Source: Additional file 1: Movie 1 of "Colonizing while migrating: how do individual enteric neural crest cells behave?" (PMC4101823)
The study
The authors use live imaging of explanted embryonic mouse gut to follow individual enteric neural crest-derived cells (ENCCs), the cells that form most of the enteric nervous system, and to measure how they move at different distances from the most caudal cell (the migratory wavefront).

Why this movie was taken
It follows single cells that started at a known distance behind the wavefront. It shows a colon explant from an E12.5 Ednrb-hKikGR mouse, with no drug treatment mentioned. All ENCCs express KikGR, a protein that is green until violet light converts it to red. A group of ENCCs 600 to 700 µm from the wavefront was photoconverted before imaging, so red marks cells from that group and green marks the other ENCCs. Two red cells are tracked with overlaid dots and lines (blue and purple in the caption; cyan and magenta on screen). Single panel, caudal to the right. Each frame is a projected confocal z-series (10x objective), one every 4 min for 10 h. No scale bar or clock is shown.

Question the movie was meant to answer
How do individual ENCCs from one starting location move over time, in speed, direction and path, relative to the gut axis and the surrounding ENCC network?

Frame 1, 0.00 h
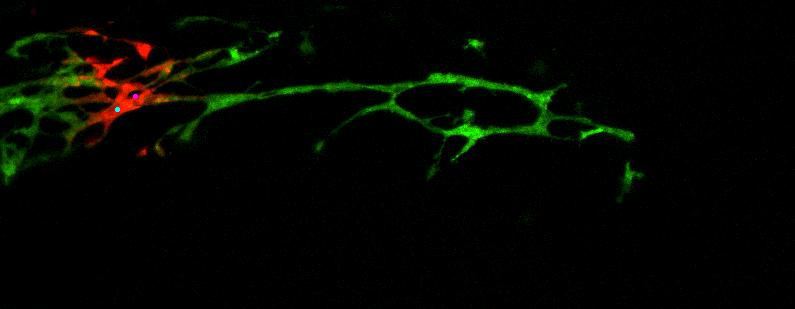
Enteric neural crest-derived cells (ENCCs) are building the enteric nervous system here by colonizing the embryonic colon, and the frame catches them partway through. Other work shows that vagal crest cells enter the foregut and advance caudally through the gut mesenchyme, mostly as contacting chains. GDNF acting through RET promotes their migration, proliferation and survival, while endothelin-3 acting through EDNRB helps keep them undifferentiated and migrating.

At this wavefront, ENCCs form sparse, branching strands that enclose a large cell-free space, and a few cells lie apart from the strands, including one at the caudal limit. Farther back, the strands join into a denser mesh, probably because more cells have arrived and divided there. The colon beyond the front has no labelled ENCCs; the unlabelled mesenchyme is simply invisible.

Photoconverted KikGR marks a compact cohort 600–700 µm behind the front, so its members can be followed within an otherwise uniform network. Cells at its caudal edge show both KikGR forms, from partial conversion or overlap in the projection. The two tracked cells start close together in the cohort's core, one slightly more caudal. The experiment asks whether such neighbours advance together along existing strands or diverge, pause and turn back; this single frame cannot reveal their motion.

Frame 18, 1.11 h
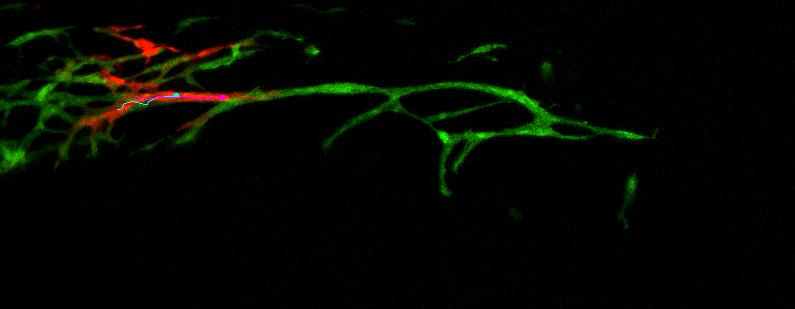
The two tracked ENCCs have left the cohort's core and moved caudally into the strand that leads to the wavefront, but not in step. The more caudal cell (magenta track) started at once and kept a nearly straight course. Its neighbour (cyan) barely moved for about half an hour, then set off along a wavier path and made about half its progress in the last 12 minutes. Both outpaced the strand tip at the front, so cells are streaming within the strand rather than being carried by its extension. Existing ENCCs probably serve as substrate, with cell contacts guiding direction.

The cohort is dispersing: some photoconverted cells extend along a parallel strand, while others remain behind. An apparently isolated converted cell below elongated and joined a side branch.

At the front, a process from the lower strand bridged the cell-free space, dividing it. The isolated caudal cell rounded, then elongated across the gut axis with little caudal gain, suggesting less directed movement without strand contact.

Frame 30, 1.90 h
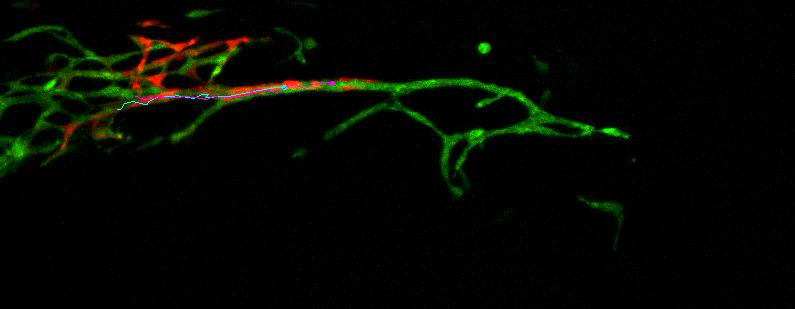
The main strand is working as a route for ENCCs: cells stream caudally along it even as its tip withdraws. Both tracked cells gained about the same distance and kept their order, but not by moving steadily together. They paused around 1.3 h; the magenta cell then resumed, while the cyan cell wavered and doubled back slightly before a burst after 1.6 h closed the gap. Weaker converted signal reaches a short way ahead of the magenta dot and keeps pace with it, so it may be that cell's own leading part. Other photoconverted cells fill the strand between and behind the two, so this is shared traffic, probably guided by contact with neighbouring ENCCs. The converted cell in the side branch also climbed into the main strand.

The network is being remodelled meanwhile. A rostral ENCC extended a process toward the strand, whereas the bridge at the front released its lower end and shortened toward the upper strand, so that link was temporary. The isolated caudal cell reached back rostrally, still without caudal progress. Another isolated cell, above the front, abruptly rounded and brightened, possibly entering mitosis, though dying cells also round up.

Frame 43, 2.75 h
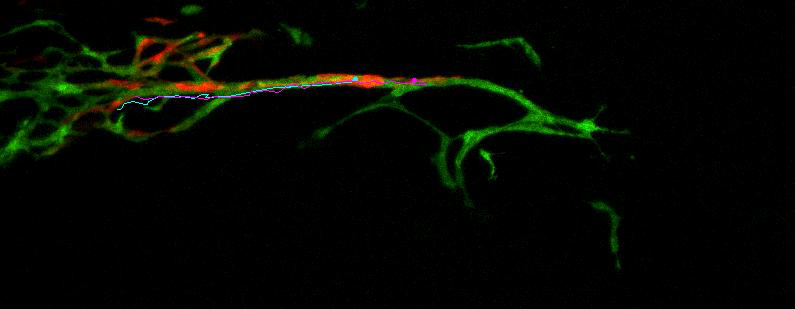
The main strand keeps carrying ENCCs caudally, but each cell moves in its own bursts. The magenta cell advanced first and passed the junction with the lower branch, then doubled back after 2.6 h. The cyan cell paused briefly, surged until about 2.35 h, then nearly stalled just rostral to the junction among bunched converted cells. Crowding or competing contacts there may slow cells, though stop-start protrusion could also explain it.

The rounded cell above the front re-spread and linked with a neighbour, so it was not dying. The largely unconverted rostral ENCC that had reached toward the strand also drew in and rounded at about 2.1–2.3 h, then reopened into a forked shape, so its first reach did not last. Both fit mitosis, though separate daughters cannot be resolved.

The network gains and loses contacts: a converted cell helped close a loop between the rostral mesh and the side branch, the bridge remnant was reabsorbed, and a cell sprouting from the lower strand detached. At the tip, the leading cell body drew back while processes fanned out, probably sampling the mesenchyme. The isolated caudal cell stretched further across the gut but did not advance.

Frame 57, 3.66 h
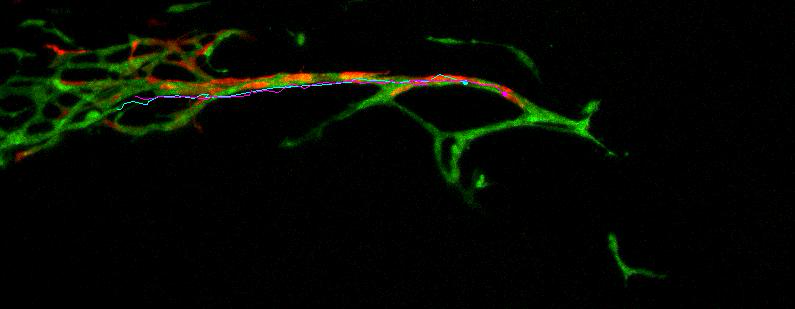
The main strand is delivering ENCCs from well behind into the upper branch of the front's loop. Both tracked cells stalled until about 2.9 h, then covered similar distances out of phase: cyan surged first, magenta pulled ahead as cyan paused, and cyan's late burst narrowed the gap again. Cyan did not stay stuck at the junction, so any crowding there was temporary. Because the front's tip barely advanced, both cells are gaining on it but have not reached it; the tip still needs fresh mesenchyme, probably a slower route than neighbours' surfaces.

The cohort is spreading in several directions. Both tracked cells took the upper branch, while another converted cell entered the lower one. Converted cells from the upper mesh fed into the main strand, yet one along the lower rostral edge moved rostrally, so starting position does not dictate direction.

Off the strand, the isolated caudal cell moved across the gut and sent a process caudally, while the detached lower cell shortened into a compact form, suggesting exploratory rather than sustained movement.

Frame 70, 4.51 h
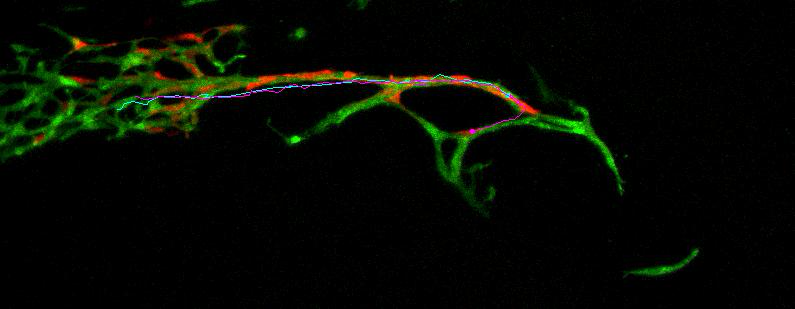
A tracked ENCC has reversed its course without leaving the network. The magenta cell reached the caudal junction of the loop and backed up briefly near 4.05 h. By 4.25 h it had rounded the corner, and it is now moving rostrally along the lower strand. A process extending ahead of the cell body suggests it repolarized onto this strand, so contact probably steers its path more strongly than any caudal cue. Cyan stayed paused until about 3.9 h, edged forward, paused again until about 4.2 h, then advanced to near the same junction. The two neighbours have thus diverged completely in direction.

At the front, the leading tip lengthened mainly across the gut axis, adding little caudal ground. The isolated caudal cell straightened along the axis and finally advanced, so strand contact is not essential for caudal progress. The cell above the front also moved caudally toward the tip, dimming, perhaps as it changed depth. An unconverted ENCC began reaching out of the branch below the lower strand into the cell-free space.

Behind, the cohort's lower loop filled with ENCCs and processes, replacing an open space with finer mesh.

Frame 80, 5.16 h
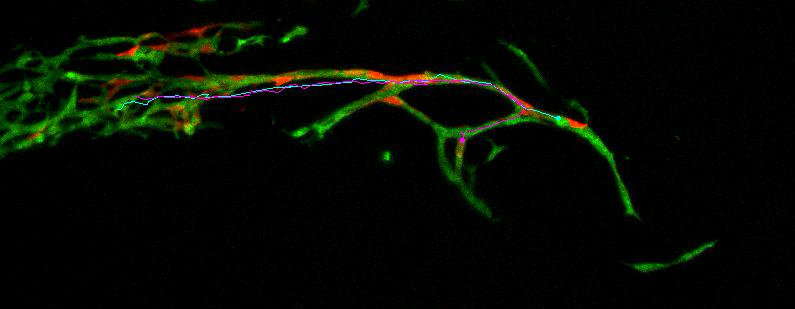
The junctions in the strand network are acting as decision points, where the two tracked ENCCs slow down and then take different routes. Cyan nearly stalled at the caudal junction around 4.7–4.85 h, then accelerated onto the strand leading to the front, the exit magenta did not take. Magenta hovered at the next junction for about half an hour and by 5.16 h had turned into a branch running across the gut, gaining no caudal ground. The cells may be repolarizing among competing contacts during these pauses; neighbours clearly do not inherit a shared direction.

The rostral mesh shows similar behaviour: a converted ENCC moved quickly caudally along an upper strand, forked, then swung toward a neighbouring strand, while an unconverted cell extended along the path it had vacated.

At the front, the tip again lengthened mostly across the axis. The cell above it drew away rostrally, reversing its approach, whereas the isolated caudal cell edged caudally. A small compact profile appeared in the lower cell-free space, either a cell entering the imaged depth or debris.

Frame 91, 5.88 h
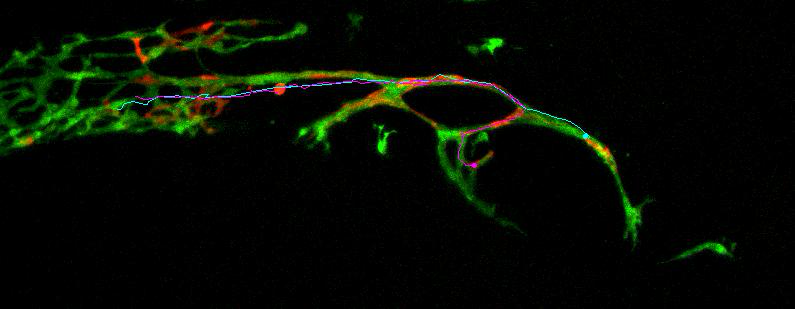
ENCCs can leave a thick strand along a neighbour's fine process, and the magenta cell now does so. The unconverted ENCC that had reached out of the cross-gut branch pulled away into the cell-free space, trailing a thin filament. Magenta's leading process bent out of the branch along that filament by about 5.3–5.4 h, and it kept extending caudally after the filament faded near 5.55 h. The tracked point paused until about 5.5 h, then followed, so protrusion preceded body movement. The unconverted cell swung up onto the lower strand by about 5.7 h. A passing neighbour may therefore have offered the exit route, though both cells could have followed the same unseen matrix. Cyan advanced until about 5.6 h, then stalled behind the front, whose tip splayed processes while growing across the axis.

Another converted ENCC has turned rostrally at the caudal junction onto the strand magenta used, so that reversal is not unique.

Contacts continue to turn over: a cell above the loop withdrew its tail from the main strand and approached the isolated neighbour. The compact lower profile sprouted processes, so it is a living cell, not debris. A converted cell beside the strand rounded up by 5.88 h, possibly for mitosis. The isolated caudal cell advanced, its body shifting into its caudal end.

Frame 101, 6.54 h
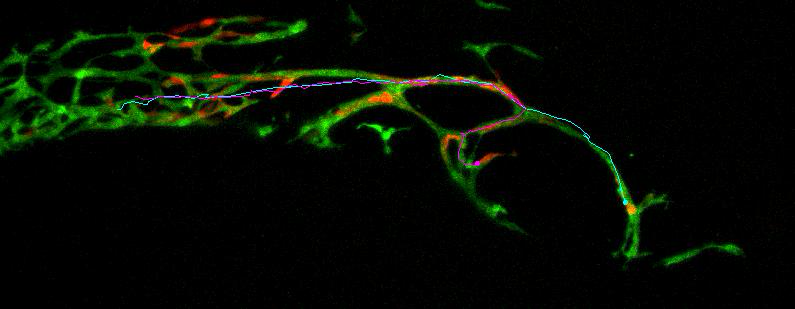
The strand behind the front is still carrying ENCCs, and the cyan cell has now nearly reached the leading fork. It ended its stall with a burst by about 6.0 h, then progressed more slowly along the curving strand. The tracked point sits at the rear of its elongated converted body, whose leading end has reached the fork. Because that strand bends across the gut, most of its travel now adds little caudal ground.

The magenta cell, in contrast, barely moved its body. Its leading process forked at about 6.0 h, then thinned and lengthened caudally into the cell-free space, so protrusion alone does not guarantee advance. The unconverted neighbour on the lower strand stretched back down to magenta's base by about 6.3 h, so retained contacts could hold its rear; weak adhesion to the mesenchyme is the alternative. The converted cell behind it kept moving rostrally and rounded the next junction.

Contacts also form from outside. The ENCC above the loop extended a fine process from about 6.1 h that reached the strand by 6.3 h, and a converted cell there later protruded toward it. The rounded converted cell re-elongated without resolvable daughters, leaving mitosis unproven. The isolated caudal cell stretched with little net gain.

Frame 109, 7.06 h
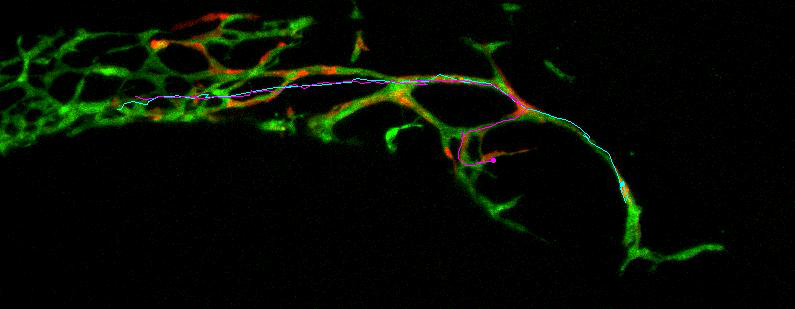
The wavefront is consolidating around a new contact while a tracked ENCC behind it retreats. The isolated caudal cell and the leading tip closed their gap by about 6.86 h, forming a continuous strand; the cell's caudal end drew back, so this gain came from joining rather than advance. The fork's side process was withdrawn by 6.99 h. Cyan's tracked point reversed rostrally along its strand until about 6.73 h, then stalled, so even near the front caudal progress is reversible. Converted signal appeared rostral to that point from about 6.7 h, and the bright end of the body let go of the fork by about 7.0 h. This fits repolarization toward a new rostral process, although crowding at the fork could have prompted it.

Magenta's leading process lengthened further, and after 6.86 h its body crept caudally, so its anchorage was not permanent. The converted cell behind it took the lower branch instead.

Within the cohort, a converted ENCC bridged the upper and main strands by about 6.73 h. Nearby, unconverted processes extended first, one into open space and another toward the main strand, and converted cells followed both, consistent with earlier cells providing a path for later ones.

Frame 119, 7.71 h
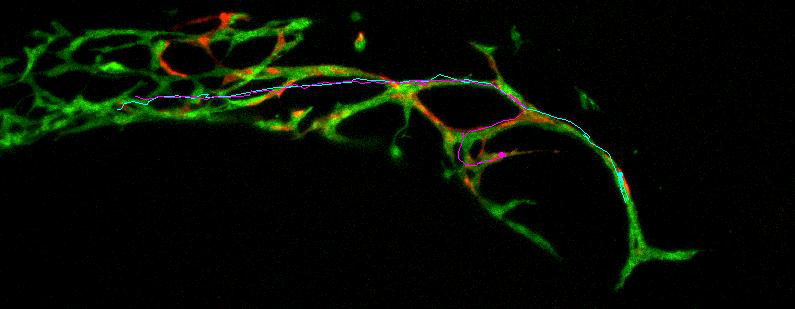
The wavefront is retracting locally while the strands behind it keep delivering ENCCs. The newly joined caudal arm shortened back toward the fork as a second arm grew across the gut, so joining the former isolated cell did not secure forward ground. Cyan mostly stalled, edging rostrally, and converted signal just rostral to it stayed next to its body, so it is probably cyan's own rostral process. A separate converted follower has entered the rostral end of the same strand, well behind it. Upstream, a converted cell slid along the main strand into the junction by about 7.6 h, so traffic itself has not slowed.

Magenta's body crept caudally until about 7.4 h, then slipped back slightly and stopped although its process kept lengthening; protrusion and body movement are again uncoupled.

Contacts are also forming behind the front. A process hanging from the junction met the compact lower cell by about 7.4 h; the cell then rounded, staying tethered as the link thinned. The side branch rostral to the junction sent out a process from about 7.5 h, nearly closing the gap to a converted cell's cluster. At the front, the lower strand's caudal end lengthened and thickened. The cell above the front reversed again and moved caudally.

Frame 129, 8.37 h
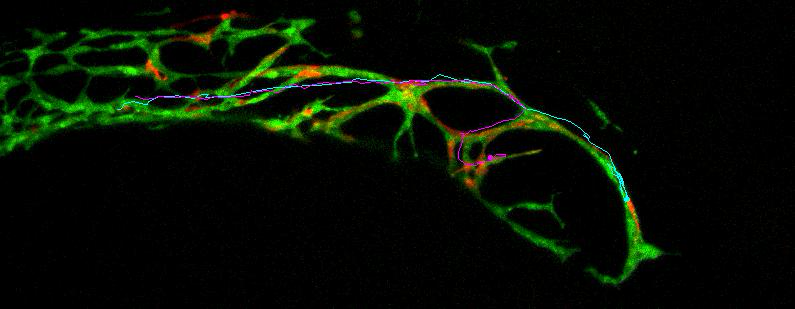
The wavefront ENCCs are redirecting their growth rather than advancing. The caudal arm shortened toward the fork while the cross-gut arm lengthened and, by 8.17 h, curled rostrally. The lower strand extended toward it, leaving a narrow gap that could enclose the cell-free space; mutual attraction is possible but unproven. Cyan backed up until about 7.91 h, then recovered nearly all its lost ground by 8.37 h, so its retreat was another temporary reversal. Converted signal again extends caudal to the tracked point and moves in step with it, so this is probably cyan's own body with its leading end turned caudally once more.

Magenta's body slipped further rostrally as its process shortened and thickened, suggesting weak anchorage at its caudal end. The process now carries more unconverted than converted KikGR, from new synthesis or from another cell entering it, and converted signal also descended the link from the lower strand to its base.

Upstream, one converted cell streamed along the upper strand into the main junction, while another probably crossed the bridge and turned caudally. Processes linked the side branch rostral to the junction with the converted cluster by 7.91 h. The junction grew a second hanging process, but the compact tethered cell dimmed, either leaving the imaged depth or degenerating.

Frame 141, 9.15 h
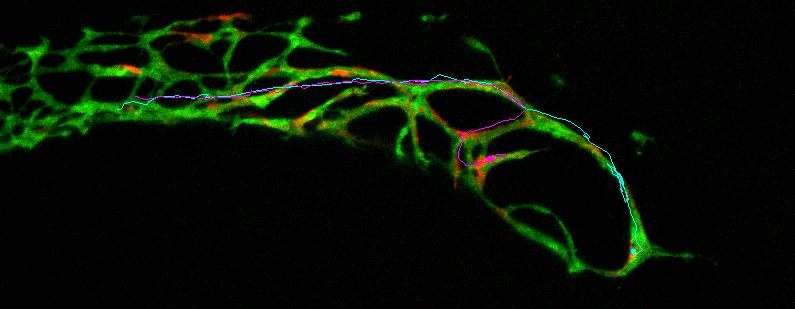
The wavefront ENCCs have closed their network around a new cell-free space. The lower strand's free prong arched over and joined its caudal end by about 8.8 h, making a small loop. The cross-gut arm and lower strand then narrowed their gap and met by about 8.9–9.0 h, forming a large continuous loop. Exploratory tips probably stop by adhering when they touch another ENCC.

Cyan travelled quickly to the fork by about 8.8 h, then slowed and turned into the cross-gut arm, edging back by 9.15 h. The converted signal ahead of the tracked point, probably its own leading end, had entered first, so it took the new link rather than the thin process the fork sent caudally. Magenta's body stayed put while its process thickened without lengthening. A largely unconverted swelling appeared along the process by about 8.8 h, so another cell body has probably moved in.

Behind, a converted ENCC streamed along the upper strand, and the cluster below extended a process toward the main strand. In the rostral mesh, another converted cell left its cross-link from about 8.5 h and turned rostrally beside a brighter unconverted cell. The isolated cell above the front moved caudally after 8.6 h and became compact.

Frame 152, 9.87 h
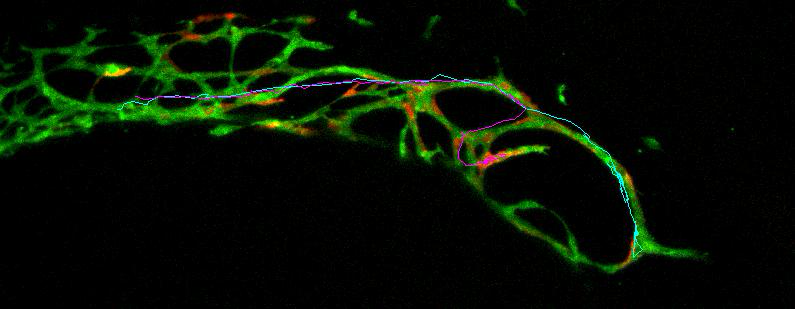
ENCCs are still changing direction as they travel the network, while the wavefront adds little ground. Cyan retreated rostrally out of the fork until about 9.41 h, recovered much of that loss by 9.74 h, then edged back again, so it has not committed to the cross-gut arm. The converted follower in the same strand kept moving caudally and has narrowed the gap to it, so traffic continues. The new loops stayed closed; the fork's caudal process thickened with little extension, possibly because a cell body entered it. Magenta's body again stayed put while its process, still largely unconverted, thickened and extended slightly, probably because it holds more than one cell.

Behind the junction, a converted ENCC left the lower cluster along the process extended earlier, reaching the main strand by about 9.87 h as its trailing link thinned. This supports processes serving as paths between strands. At the cluster's other end, an unconverted cell moved rostrally and became compact, tethered by a narrowing link. Cells from one cluster therefore polarized in opposite directions, suggesting local contacts can override any shared caudal cue.

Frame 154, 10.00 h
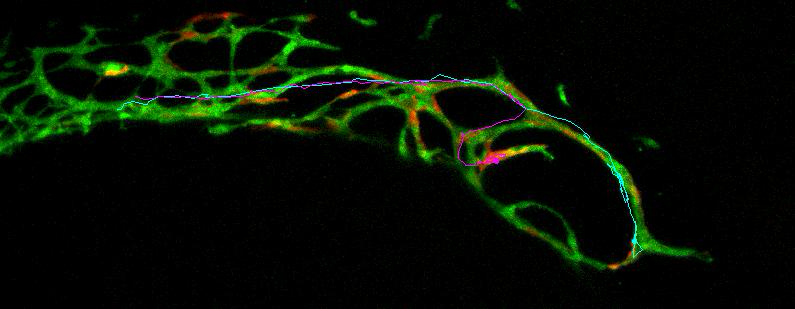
The ENCC network keeps its shape over these last 8 minutes while cells continue to shuttle within it. Cyan moves a short way back toward the fork, one more small reversal rather than a commitment. The converted cell upstream slides caudally along the same strand toward it, and converted KikGR in the cross-gut arm shifts away from the fork toward the join with the lower strand. The closed loop is therefore probably a usable route, although it leads across the gut rather than beyond the front. Magenta's body makes a small caudal step within ground it already covered, while its process tip bends.

The converted cell that reached toward the main strand slips slightly back, so that contact may have been tentative.

Over 10 h, two neighbours from one cohort ended far apart: cyan near the wavefront, magenta diverted behind it. In this movie, available strands and local repolarization, rather than starting position alone, appear to set each cell's path.

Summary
Enteric neural crest-derived cells (ENCCs) colonize this colon as a network of contacting cells that serves as both tissue and route. From 0 to 4 h, photoconverted cells left their cohort and streamed in bursts along the main strand. Both tracked cells outpaced the front, whose tip had to enter mesenchyme without labelled ENCCs. Near 4.05–4.25 h the magenta cell turned rostrally at a junction. It entered a cross-gut branch by 5.16 h and, from about 5.3 h, protruded into the cell-free space along a fine filament left by an unconverted neighbour, after which its body gained little ground. Cyan took the frontal strand, neared the fork by 6.54 h, reversed, reached the fork by about 8.8 h, then shuttled.

The network was rebuilt throughout. The isolated caudal cell joined the tip by 6.86 h, the arm retracted, and the tips closed a large loop at about 8.9–9.0 h. The most caudal labelled point gained about 120 µm by 6.54 h but kept only about half of that at 10 h, against about 650 µm for cyan. Steering by neighbour contact is my inference, since no contact or signal was perturbed.

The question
The movie answers this partly. Paths are clear: both neighbours shared the main strand until 3.66 h, had diverged by 5.88 h, and by 10.00 h one was near the front and the other in a side branch. Movement was overall caudal but saltatory, with pauses, reversals and cross-gut travel, mostly along existing strands; even magenta's exit began along a neighbour's filament. Using the stated 600–700 µm starting distance as a rough ruler, both averaged about 120 µm/h caudally to 3.66 h. Cyan netted about 65 µm/h caudally over 10 h and covered about 115 µm/h along its path; magenta netted about 45 and covered about 85 µm/h, nearly all before 5.9 h. Exact speeds need a scale. Another converted cell stayed in the rostral mesh, changed strands and turned rostrally after about 8.5 h, so the tracked pair does not span the cohort's behaviour. One explant and one starting distance cannot define typical behaviour or compare starting positions.

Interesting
1. Front membership changes. Cyan, from well behind, reached the fork (about 8.8 h), a converted follower trailed it, and converted signal entered the cross-gut arm (10.00 h), so leading cells may not be a fixed population. I am confident of the arrival, less so of exchange. Converting tip cells and following their rank would test it.

2. A neighbour's process can open an exit, but protrusion and body movement then uncouple. Magenta's process followed the filament at 5.3–5.4 h, then lengthened while its body stalled or slipped back until about 7.9 h. Its base kept contacts, which could anchor it; weak adhesion is the alternative. The later thickening (8.8–10.00 h) is largely unconverted and probably includes another cell. Some fine processes could be neurites, which in other work run caudally along ENCC chains up to the wavefront (PMC3725693). A neuronal marker with membrane and nuclear labels would tell, and integrin or N-cadherin perturbation would test anchorage.

3. Wandering tips closed loops. The arm and lower strand grew toward each other and joined (8.37 versus 10.00 h), which could set mesh geometry. Closure is clear, but attraction versus chance contact followed by adhesion is unresolved. Comparing many tip trajectories with a random-growth model, then ablating one partner, would test it.

